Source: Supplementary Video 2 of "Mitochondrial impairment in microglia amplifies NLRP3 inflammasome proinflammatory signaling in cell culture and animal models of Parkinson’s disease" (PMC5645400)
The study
The authors expose cultured mouse microglia, with or without priming by the bacterial inflammogen LPS, to two pesticides that inhibit mitochondrial complex I (rotenone and tebufenpyrad), and examine mitochondrial state and NLRP3 inflammasome signalling.

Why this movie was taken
It is one of three time-lapse films of LPS-primed wild-type microglia given vehicle, rotenone or tebufenpyrad, listed in that order; by that order this is the rotenone film (no label in the frames shown confirms it). The text does not make clear whether these are primary cells or the wild-type mouse microglial line also used. Priming elsewhere in the study was 1 µg/mL LPS for 3 h, then washing; the rotenone dose for this film is not stated (1 µM in most experiments). Red is MitoSOX Red, a live-cell dye that reports mitochondrial superoxide (brighter when oxidised by it). Single panel, Cytation 3 imager, one image per hour, 13 frames; no clock or scale bar is visible in the frames shown.

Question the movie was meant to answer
Does the mitochondrial superoxide signal in primed microglia change over time during rotenone exposure, and if so, when and in how many cells?

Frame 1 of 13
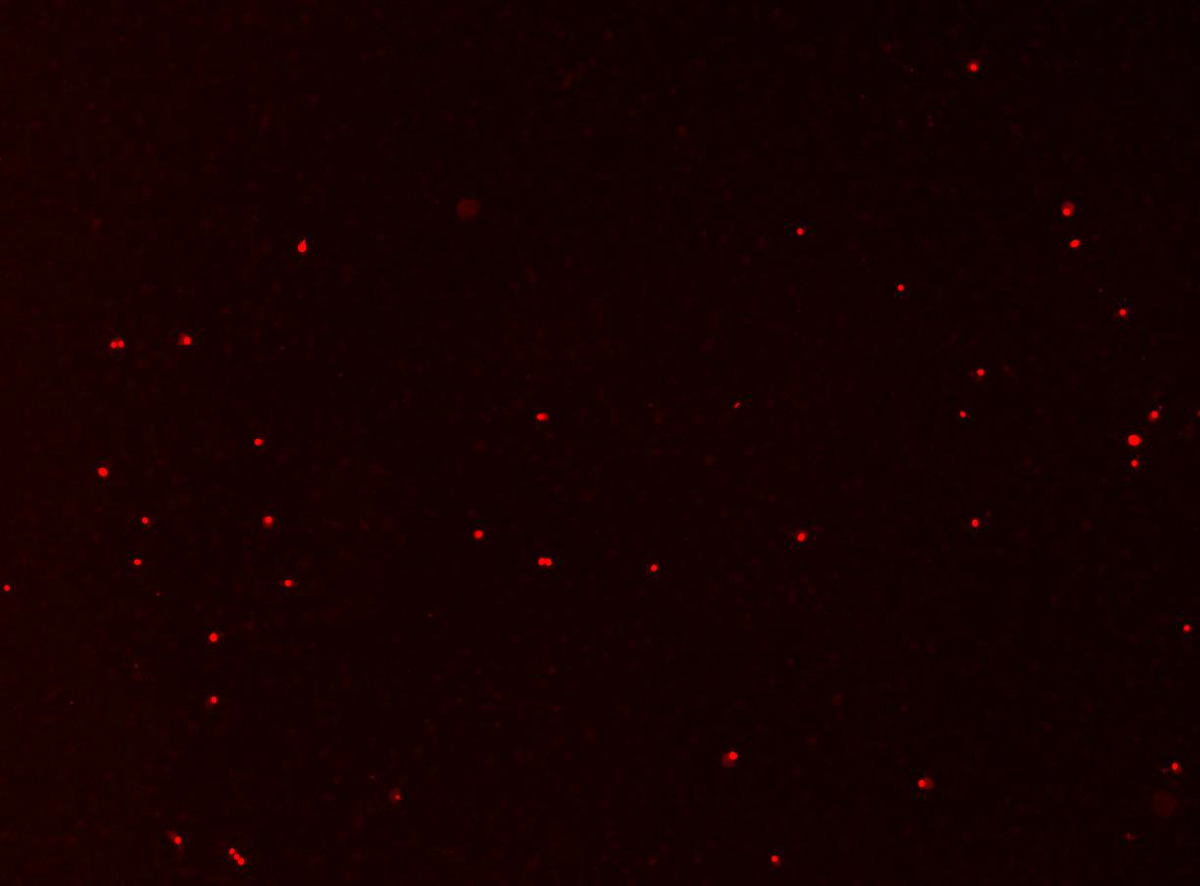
Microglia, the brain's resident macrophages, carry mitochondria whose complex I passes electrons from NADH into the respiratory chain, and a small leak of those electrons to oxygen makes superoxide that is normally cleared. LPS priming, known from other work, acts through TLR4 and NF-κB to raise NLRP3 and pro-IL-1β, leaving the cells waiting for a second signal. Rotenone, presumably the drug here, blocks complex I at its quinone site, so electrons back up and more superoxide can form; mitochondrial damage of this kind is a candidate second signal. MitoSOX, a cation drawn into energised mitochondria, fluoresces once oxidised and bound to nucleic acid.

At this first time point the population is mostly quiet: roughly 40 scattered cells shine strongly, while faint mottling between them probably comes from many more cells with little oxidised dye, though without a cell stain I cannot give a fraction. The bright cells are compact and rounded, some in touching pairs, and none shows resolvable mitochondria. They may be truly high in superoxide, but they are perhaps stressed or dying cells whose oxidised dye has moved to nuclear DNA, already present from culture or priming. They are the baseline against which recruitment of the dim majority can be judged.

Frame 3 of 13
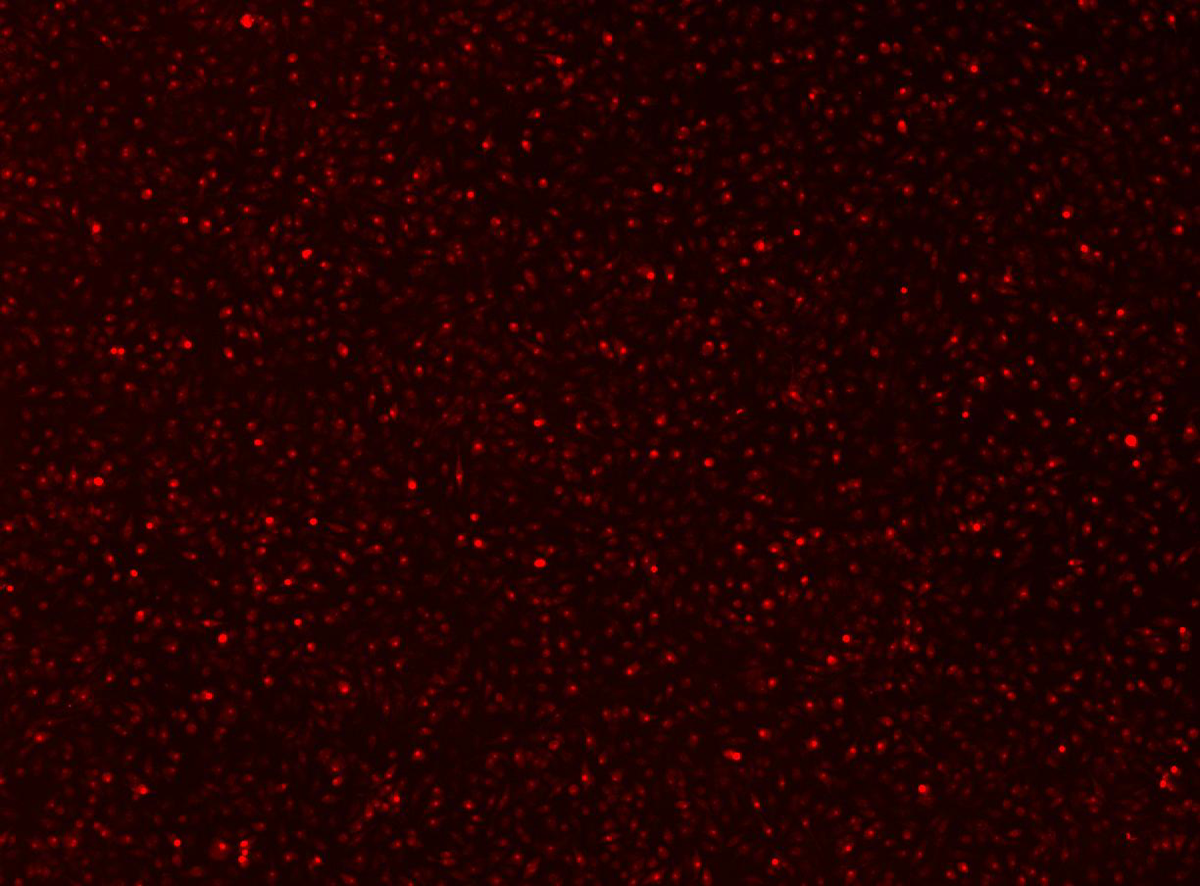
The quiet majority of microglia has now begun to accumulate oxidised MitoSOX, so the signal is spreading through nearly the whole population rather than through a few damaged cells. One hour in, well over a thousand cells were already detectable, mostly as a faint glow; by two hours about 2,300 stand out, some strongly and many weakly, which confirms that the earlier mottling was dim cells. Neighbours differ in brightness and no front crosses the culture, as expected if each cell responds on its own to a drug in the medium. Most of the originally bright cells remain in place, so this is recruitment of new cells.

Complex I block, with electrons leaking to oxygen, would probably explain this. Over the same two hours the vehicle film keeps about 70 strong cells among a majority that stays barely visible, so dye loading and ordinary leak alone do not produce this rise. Oxidised dye is retained, however, so brightness sums past oxidation, and the drug could also alter dye uptake. Many cells show a compact bright centre with a fainter elongated surround, perhaps dye in the nucleus as well as mitochondria.

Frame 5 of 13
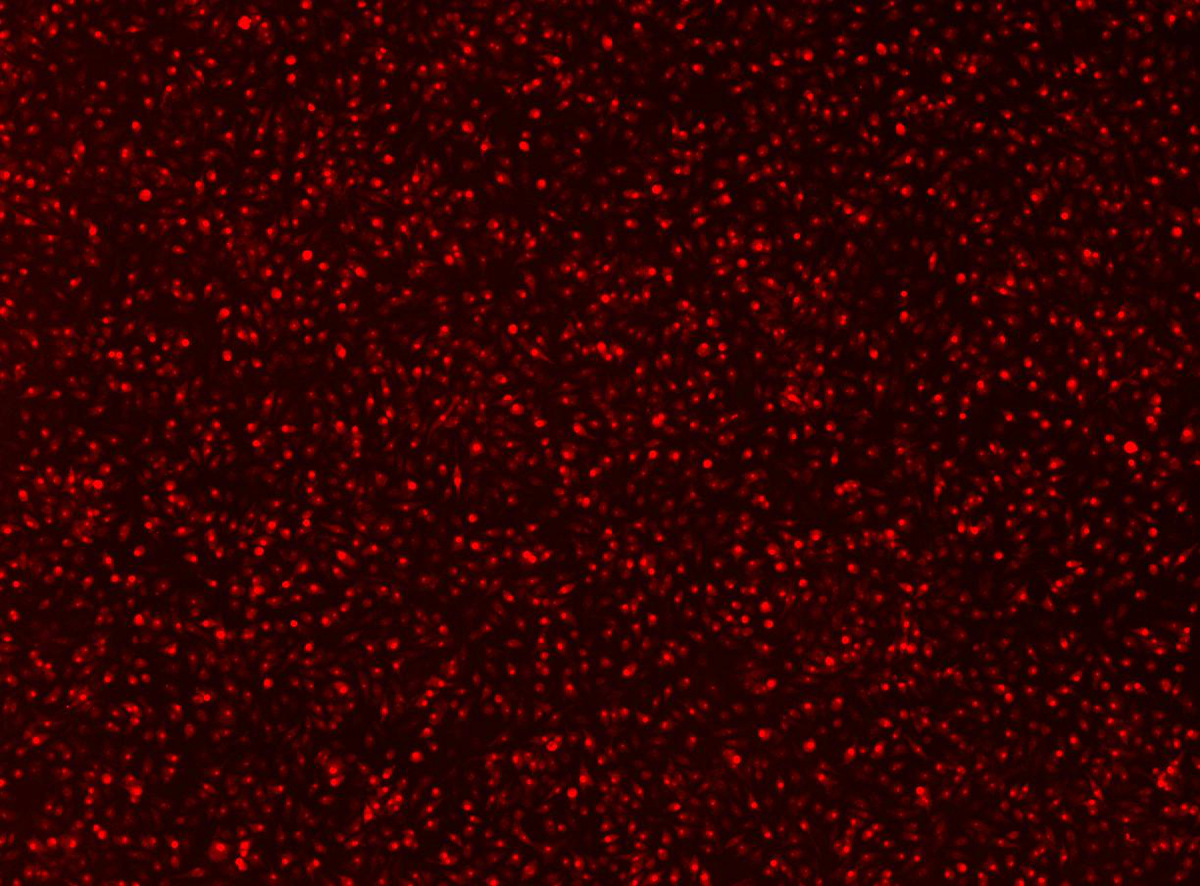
The microglia keep accumulating oxidised MitoSOX between two and four hours, and the change is now mainly a deepening of the response in cells already recruited. Cells that were faint at two hours are clearer at three and bright at four, mostly without leaving their places, so dim neighbours are catching up with the early responders while some remain weak. The brightest cells may be near the detector's ceiling, which would hide further increases in them.

Rotenone is known to block complex I within minutes, so this hours-long climb probably reflects continuing oxidation summed by a retained product, not slow drug action; continued dye uptake could contribute. Many cells still concentrate signal in a compact centre within a fainter, sometimes spindle-shaped body, consistent with oxidised dye binding nuclear DNA. That could follow mitochondrial overloading or falling membrane potential, so brightness is not a pure measure of superoxide. I see no widespread cell loss, so the rise does not require mass death.

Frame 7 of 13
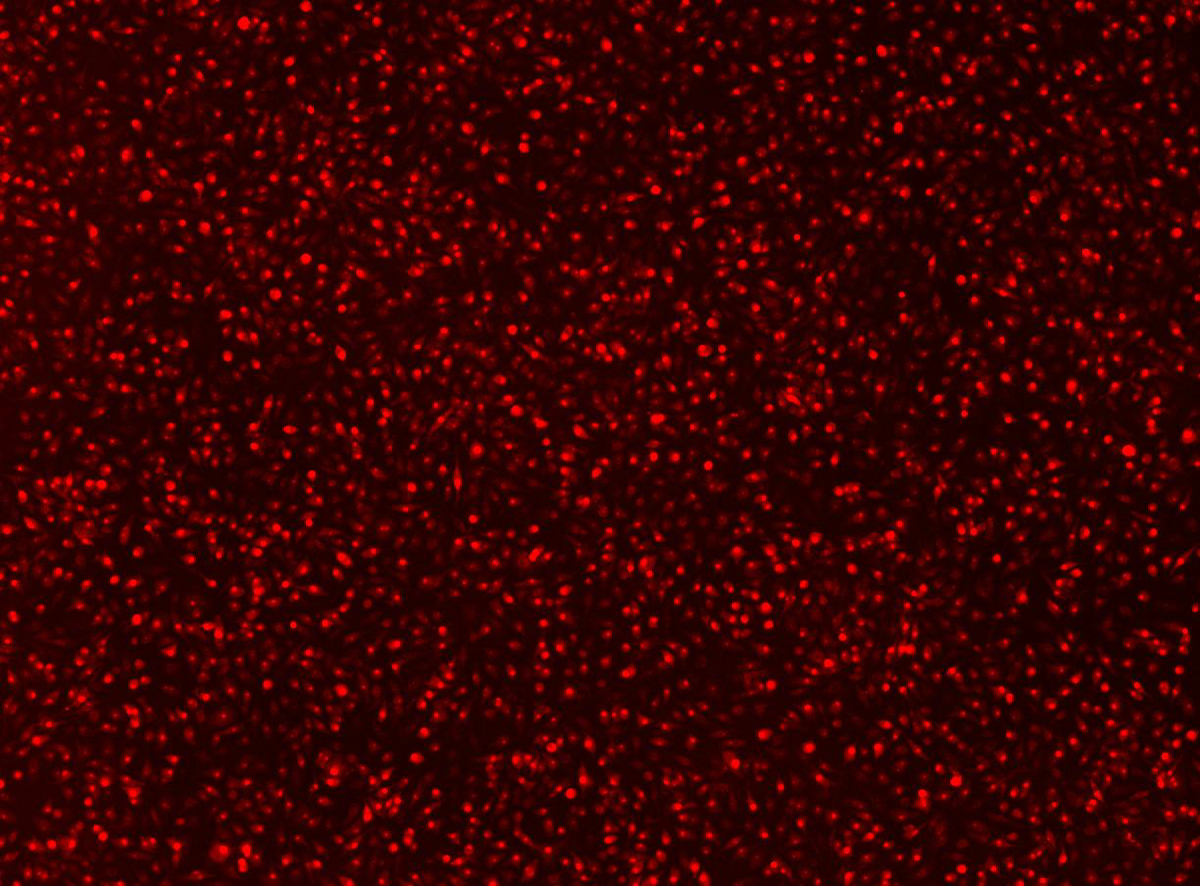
The microglia now gain oxidised MitoSOX only slowly: most cells that were bright at four hours look much the same at six, while some fainter, spindle-shaped neighbours become a little clearer. Recruitment was therefore largely over by four hours, and this interval adds a modest deepening, with cells still unequal.

The slowing need not mean that superoxide production has fallen. Probe could be running low, its DNA binding sites filling, or partly depolarised mitochondria drawing in less dye, and the brightest cells may be clipped by the detector. Because oxidised product is retained, a flattening curve is compatible with lower production, but steady production with a limiting probe would look similar.

Most cells hold their positions and I see no wave of rounding or detachment, so the population tolerates this state for now. Primed microglia are known to lean on glycolysis, which could help sustain ATP with complex I blocked; this film does not test that.

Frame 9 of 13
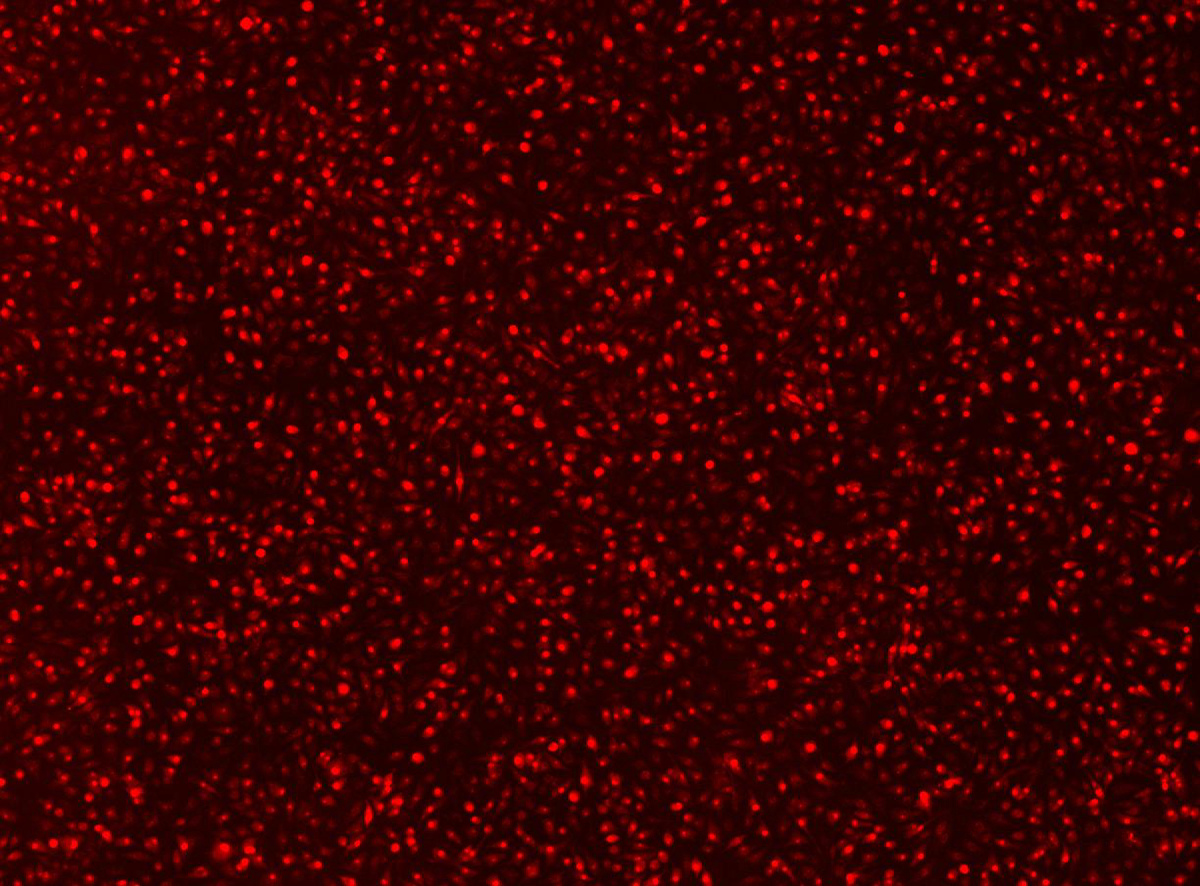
The microglia have reached a plateau as a population: between six and eight hours, total oxidised MitoSOX neither rises nor spreads to a new group of cells. Under that flat total, individual cells begin to part ways. The brightest hold their signal, although most are clipped by the detector, while cells of intermediate brightness start to dim, by roughly 6% of their whole-cell signal. Ranking is largely preserved, so the differences between cells are lasting rather than pulses of superoxide, and probably reflect unequal dye loading, mitochondrial mass or nuclear dye binding as well as unequal superoxide production.

The first dimming suggests that in these cells new oxidation no longer keeps up with dye loss or bleaching. It does not show that complex I has recovered.

I see no wave of cells vanishing or suddenly turning bright, which argues against synchronous lysis. If NLRP3 is activated here, it has not caused visible mass pyroptosis (inflammatory lytic death), though scattered deaths could be missed because a corpse can stay attached with its DNA stained. Inflammasome signalling itself is not reported by this dye.

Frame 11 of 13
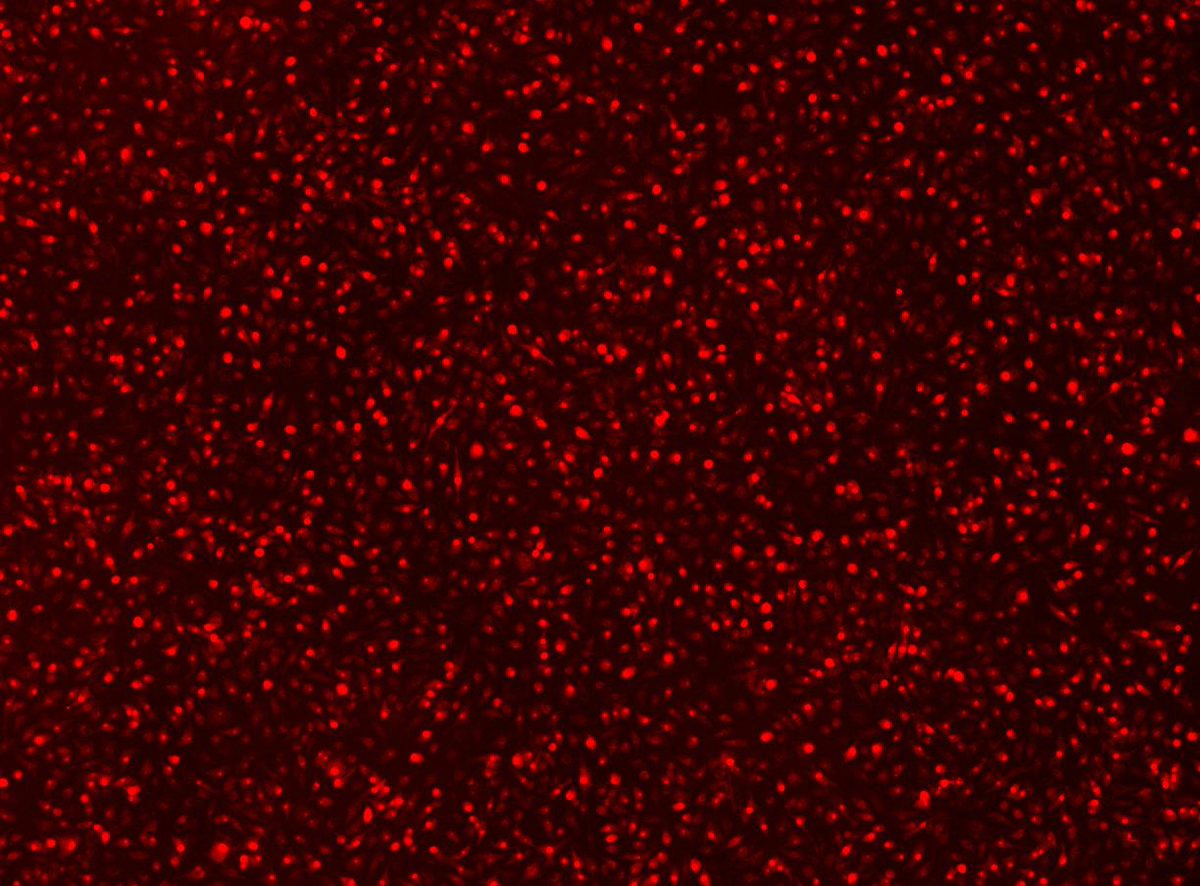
The microglia stay level only as a population total: from eight to ten hours no new group of cells is recruited, but cells of weak and intermediate brightness keep losing oxidised MitoSOX, by roughly another 6% of their signal. The brightest cells show no loss, though clipping would hide a small one, and most cells keep their places and rank. The diffuse glow between cells did not fall and rose slightly, so dimmer illumination does not explain the fading. Dye leaking from cells into the medium would fit both changes, but bleaching and a slight softening of focus could contribute.

The flat total has now lasted about four hours, against a main rise that took about the first four. This makes a delayed second burst of oxidation unlikely up to this point, unless clipping or exhausted probe hides it. The persistence of strong signal probably reflects oxidised dye held on nucleic acid, so it records earlier oxidation and cannot show whether electrons are still leaking at complex I. Cells remain attached with no wave of clearing, so sustained dye oxidation has not been followed by visible mass detachment.

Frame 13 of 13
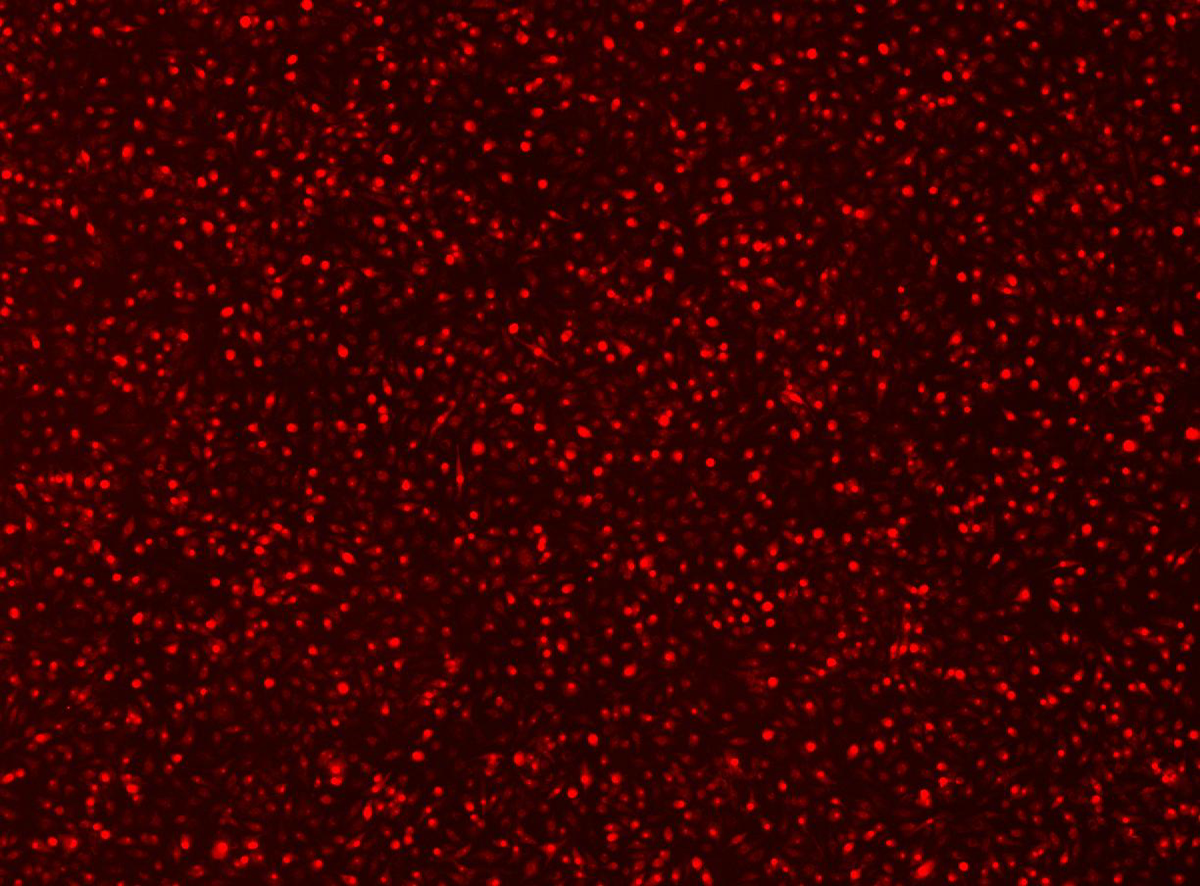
The microglia end the film still loaded with oxidised MitoSOX, and between ten and twelve hours they show no second rise and no new group of responders. The slow fading of weak and intermediate cells continues: since six hours they have lost about a sixth to a fifth of their signal, while the brightest, mostly clipped by the detector, have not visibly dimmed. In intermediate cells the compact centre dims slightly more than its surround, so the signal is not withdrawing into nuclei; dye loss, bleaching or softer focus could each contribute.

Over the whole film, the signal spread from about 40 strong cells to well over a thousand, starting within the first hour and mostly complete by four, then levelled at about six. The vehicle film shows no such rise over its 12 frames, and the film of tebufenpyrad, the other complex I inhibitor, shows nearly the same rise and slow fade. Together these support early superoxide production after complex I block, recorded by a retained dye, but do not show how long production lasted. Nor does the film show whether NLRP3 was activated, although no mass cell loss followed.

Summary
Complex I of the respiratory chain leaks some electrons to oxygen, forming superoxide. Rotenone, the drug here by the order of the films, is known to block complex I so that electrons back up and the leak can grow. MitoSOX enters energised mitochondria, and its oxidised product binds nucleic acid and largely stays, with a large gain in fluorescence on DNA (PMC6278870), so brightness records past oxidation more than the current rate.

At 0 h about 40 rounded microglia shine strongly among a faint majority. By 1 h well over a thousand are detectable and by 2 h about 2,300, with no front crossing the culture. The signal deepens until 4 h, mostly in cells already recruited, and gains slightly by 6 h. The population total then stays nearly level to 12 h, while weak and intermediate cells lose about a sixth to a fifth of their signal and the brightest, mostly clipped, do not visibly dim. Falling superoxide production, exhausted probe, filled binding sites or dye loss could each shape this phase. Most cells keep their places without mass detachment. NLRP3 is not reported, so the film cannot show whether this state activates it.

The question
Yes, the MitoSOX signal changes. It rises within the first hour and mainly over 0 to 4 h (frames 1 to 5), from about 40 strong cells to well over a thousand, with nearly all of roughly 2,600 detected cells brighter than at the start. Frame 7 shows a small further gain; frames 9, 11 and 13 show a level total with slow fading of the less bright cells and no second rise. In the vehicle film about 65 to 70 strong cells persist and the rest, numbering about two thousand, brighten only slightly over 12 frames. The tebufenpyrad film rises and fades almost as this one does. The rise therefore goes with complex I inhibitor treatment, assuming matched imaging, though each condition is a single film. Whether it is purely superoxide is less certain, because dye uptake, other oxidants or clipping could shape the curve.

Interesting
First, neighbouring microglia remain unequal from 4 to 12 h, weak beside strong. This could reflect lasting differences in mitochondrial mass, superoxide production or dye uptake. I am confident of the pattern, not the cause; a mitochondrial mass dye and a membrane-potential dye in the same cells would separate these.

Second, weak and intermediate cells fade after 6 h with both complex I inhibitors, while the still-dim vehicle cells go on brightening slightly. Production may have fallen below dye loss, perhaps as mitochondria depolarise, or dye may bleach. I am confident of the fading, unsure of the cause. Shorter exposures that avoid clipping, fewer images per well, and fresh MitoSOX added at 10 h would test it.

Third, most cell bodies move less than about half a cell-centre diameter over 8 h (frames 5 to 13), although cultured microglia are often motile. Vehicle cells are about as still, so rotenone is probably not the cause; crowding or priming could be. Hourly images miss brief excursions. Tracking at minute intervals with and without LPS, at several densities, would test this.

